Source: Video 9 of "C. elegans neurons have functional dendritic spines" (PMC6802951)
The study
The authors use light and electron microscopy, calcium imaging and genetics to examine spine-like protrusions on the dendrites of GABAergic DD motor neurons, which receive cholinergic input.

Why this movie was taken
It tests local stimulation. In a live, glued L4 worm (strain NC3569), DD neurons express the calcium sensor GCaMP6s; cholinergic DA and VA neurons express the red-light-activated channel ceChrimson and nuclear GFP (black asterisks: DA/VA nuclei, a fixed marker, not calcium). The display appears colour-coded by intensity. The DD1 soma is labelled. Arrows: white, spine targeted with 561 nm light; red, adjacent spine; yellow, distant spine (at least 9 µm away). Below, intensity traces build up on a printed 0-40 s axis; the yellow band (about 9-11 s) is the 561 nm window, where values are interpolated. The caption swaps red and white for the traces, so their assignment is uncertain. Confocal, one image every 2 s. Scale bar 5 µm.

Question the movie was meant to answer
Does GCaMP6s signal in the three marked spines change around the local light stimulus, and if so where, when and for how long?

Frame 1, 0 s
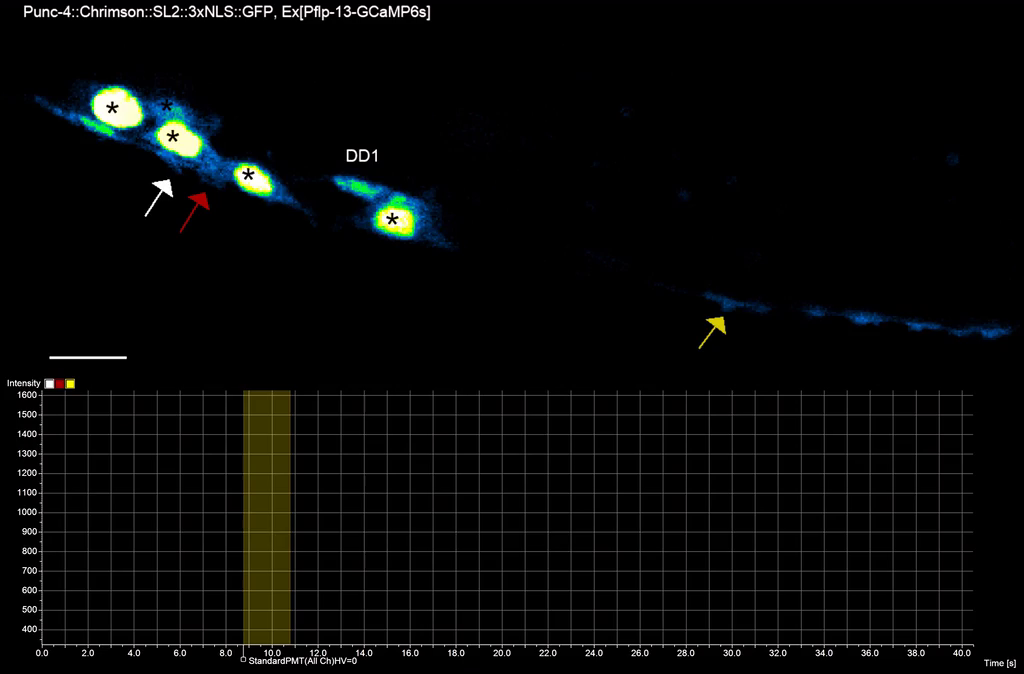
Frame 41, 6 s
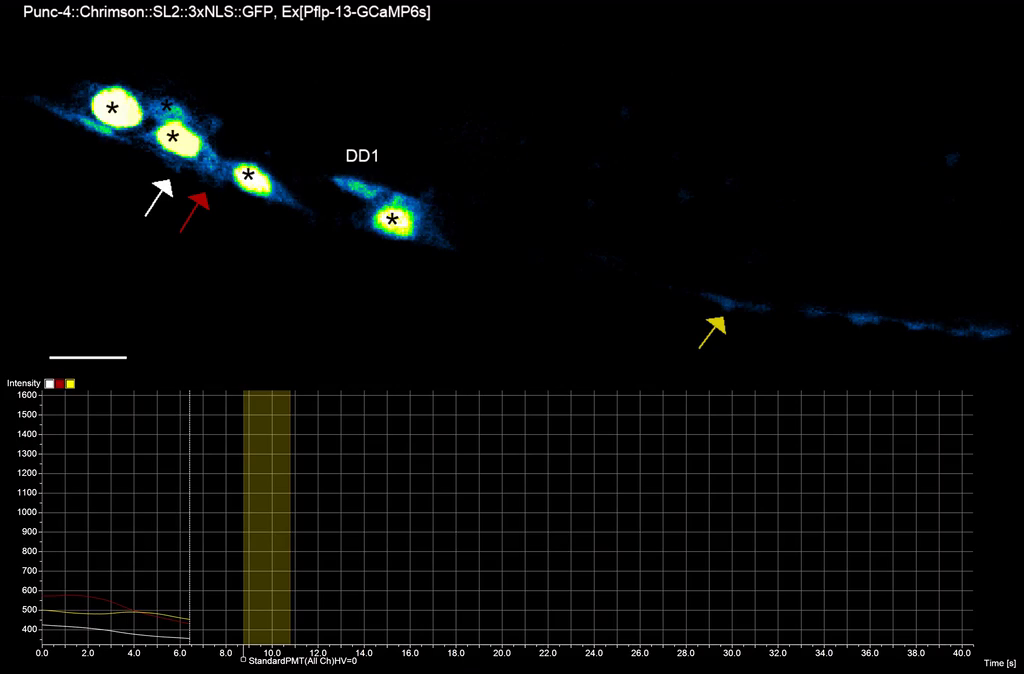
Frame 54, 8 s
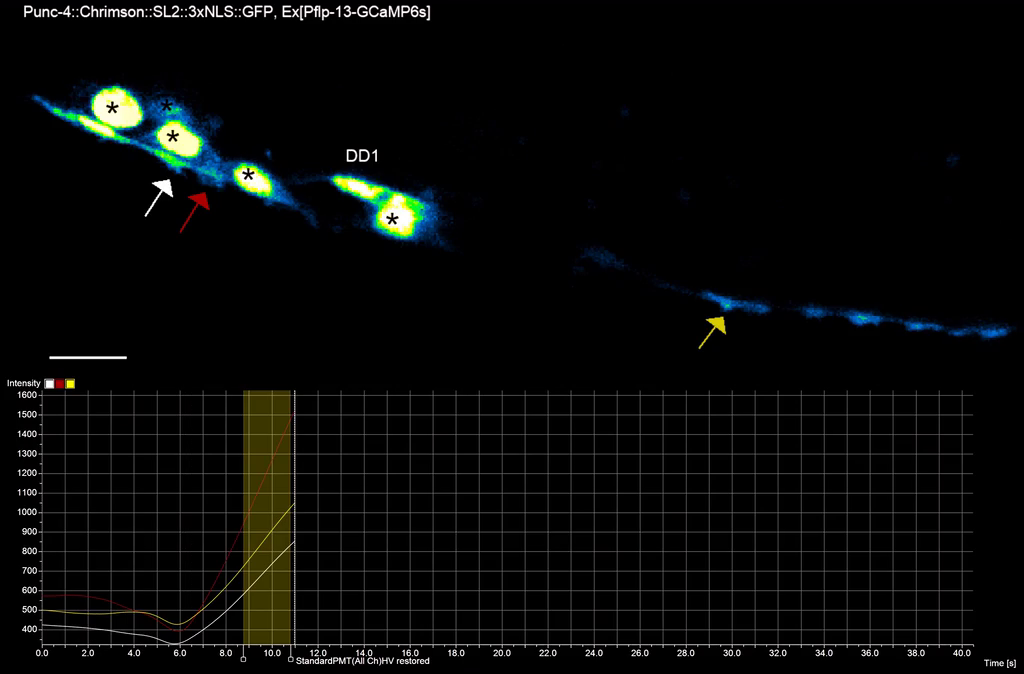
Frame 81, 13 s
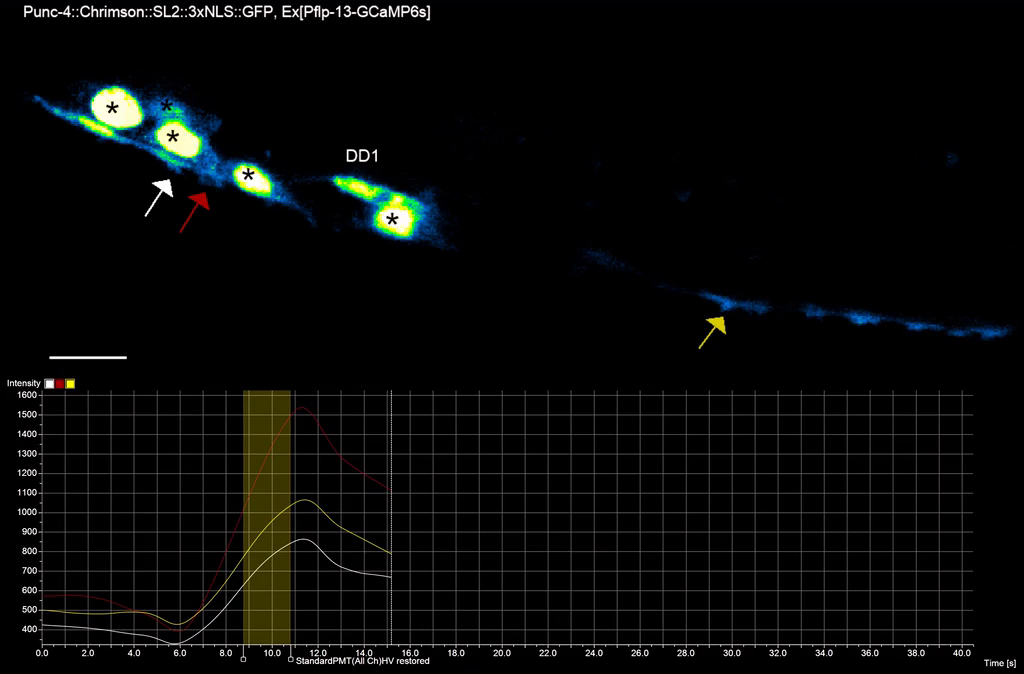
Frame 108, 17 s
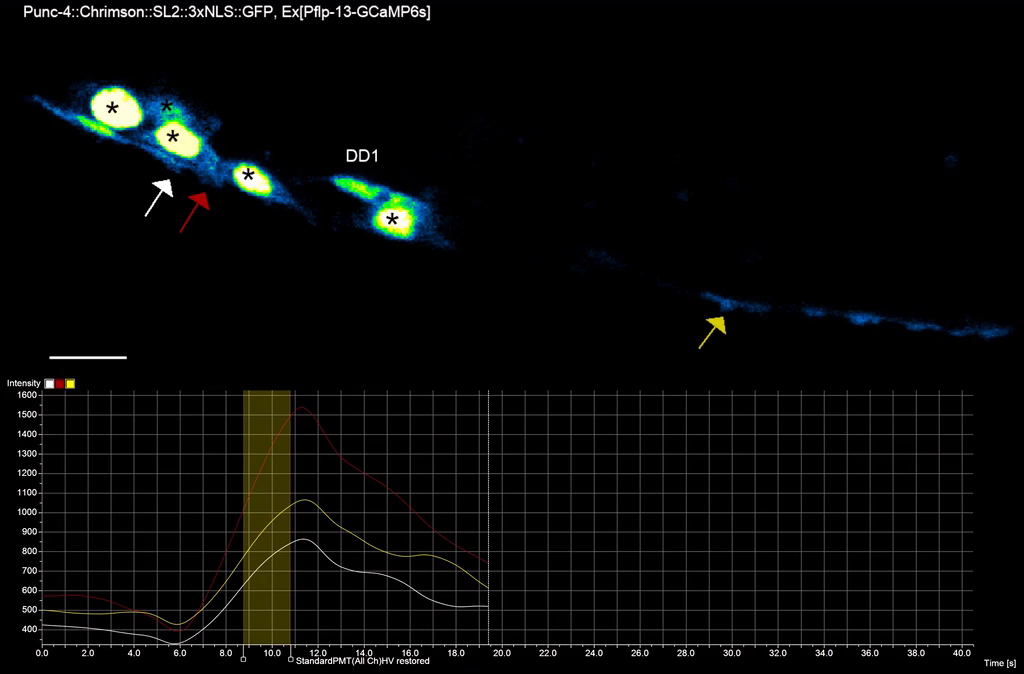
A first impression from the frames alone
A local light target is followed by a response across all visible DD1 compartments that does not weaken steadily with distance. Seen in frames: between the last pre-light sample (about 6.4 s) and the first post-light sample (about 11 s), GCaMP6s rises about 3.5-fold in the probable target and about 2.3- to 2.4-fold in the other nearby spine and the distant spine. The DD1 soma and distant dendrite also brighten. Inference: a cell-wide depolarization with voltage-gated calcium entry, plus some extra input at the target, fits better than calcium diffusing tens of micrometres. The adjacent spine has the smallest absolute rise although it is 2-3 µm from the target, so the target may still hold a partly private signal on top of the global one. Limits: the trace assignment is uncertain, nuclear GFP glow inflates the nearby baselines, and this is one trial.

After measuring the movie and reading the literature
Local light flash brightens the whole motor neuron
In one worm, after light was aimed beside one spine of a motor neuron, calcium signal was higher in the next image in every marked spine, the cell body and dendrite up to about 56 µm away; the paper already reports the rise in spines, and this single trial cannot show its cause or how it spread.

DD1 is a GABAergic motor neuron with small dendritic spines facing cholinergic axons. Here red-shifted light is aimed beside one spine and calcium imaged about every 2 s. The first reader saw calcium rise everywhere visible and proposed cell-wide depolarisation plus a private extra signal at the target.

What cannot be tested comes first: there is one trial, no voltage recording, no channel mutant, no fast imaging, and no other movie with local light. Cause and route remain open.

The rise itself is seen. From 6.4 to 11.0 s three of three spine traces rise: 3.6-fold (red), 2.4-fold (white), 2.3-fold (yellow). Pixel matching supports the caption (red is the target), by a narrow margin. Soma and anterior dendrite at least double. Along the posterior process, 19 of 19 bins peak in the first image after light and 18 rise clearly. Nothing drifts. Of 14 fixed patches, 12 do not rise; two beside a nucleus near DD1 do, probably overlapping shaft.

One part needs correcting. Along the posterior process the fold rise falls with distance (Spearman -0.53, p=0.02, bins not independent), although the adjacent and 38 µm spines rise about equally. Clipping forbids a full distance curve.

Diffusion is too slow (inference). I prefer cell-wide depolarisation amplified by stores, at about 45%. Against it, ryanodine removes significance at all three sites in the paper, and distal weakening suits lossy spread. Excitation of a cholinergic neuron contacting many spines fits nearly as well: cholinergic nuclei lie against the target, and VA2 contacts 9 of 12 DD1 spines. A spontaneous event is possible: Video 6 shows two unstimulated events across all five spines in about 90 s, but its soma hardly changes.

The private target signal does not survive group data: over 15 videos the excited spine has the smallest mean rise, with overlapping errors.

The core finding is in the source paper: text, Video 9 caption and Figure 4J report significant rises at excited, adjacent and distant spines, with ryanodine and no-retinal controls. The authors favour store-dependent spread and mention shared input. Philbrook 2018 reports retinal-dependent evoked calcium in GABAergic neurons; ASEL offers a precedent for EGL-19-driven dendritic spread. Left over are a responding soma and far dendrite, and distal weakening, in one animal: a small addition to a published result.

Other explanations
1. Presynaptic spread (about 25%): the light excites one or more A-class neurons that release onto many DD1 spines. FOR: cholinergic nuclei lie against the target; 9 of 12 DD1 spines share VA2, and Fig 2C shows VA2 contacts along the 25 µm reconstruction. AGAINST: ryanodine suppression, though it was bathed on the whole worm and might act presynaptically (inference); the soma rise would still need spread inside DD1. Scattered light is part of this rival and was not measured.
2. Store-calcium wave, the paper's reading (about 13%): FOR: ryanodine and unc-68 data, SER in shaft (Fig 3A), distal weakening. AGAINST: needed speed; most spines lack SER in Fig 3A.
3. Spontaneous event coinciding with light (about 12%): FOR: Video 6 shows 2 events in about 90 s, spine correlations 0.73-0.99, so roughly 10% chance of an onset in a 4.6 s gap. AGAINST: in Video 6 soma goes only 32 to 37 and correlates 0.44-0.76 with spines, unlike the at least 2.2-fold soma rise here (focus could differ); group and no-retinal data.
4. Gain, bleedthrough, focus or drift (about 3%): 'HV restored' is printed at the light window, but 12 of 14 fixed patches do not rise, 2 do; no drift.
Remainder: unlisted causes.

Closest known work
PMC6802951 (opened): nearest. Same movie, same three-spine result, with group data and controls. Left as new: only the unreported soma and far-dendrite rise and the distal weakening, in 1 trial.
PMC6057746 (opened, passages): Chrimson in cholinergic neurons evokes GCaMP6s transients in GABAergic motor neurons, absent without retinal, reduced in acr-12 and nrx-1; wide-field light, no comparison of spines by distance in the passages read.
PMC6401061 (opened, passages): EGL-19-dependent regenerative depolarisation in the ASEL dendrite; precedent for the mechanism, different cell.
PMC9120479 (abstract only): calcium action potentials in enteric motor neurons AVL and DVB.
PMC4476683 (abstract only): back-propagating spikes coupled to ryanodine receptors in mammalian spines.

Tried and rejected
Drift rejected. Gain/bleedthrough mostly rejected, with 2 of 14 contrary patches. First automatic trace reading was caught on gridlines and a cropped peak; redone by tracking, with white's first and red/white's late points partly filled from the plot and floor. Checks failed partway (memory, missing value); repeated in 28, 33, 37. Whole-crop signal in Videos 7-8 jumps with the light dot in no-retinal worms too, so a check used spine boxes outside dot frames; Video 7 spines did not rise consistently (27 of 36 at or below 1.2x). Soma and anterior fold changes are clipped, so unusable for distance. The 29 µm patch lies at the display floor; its x8.7 display ratio was discarded.

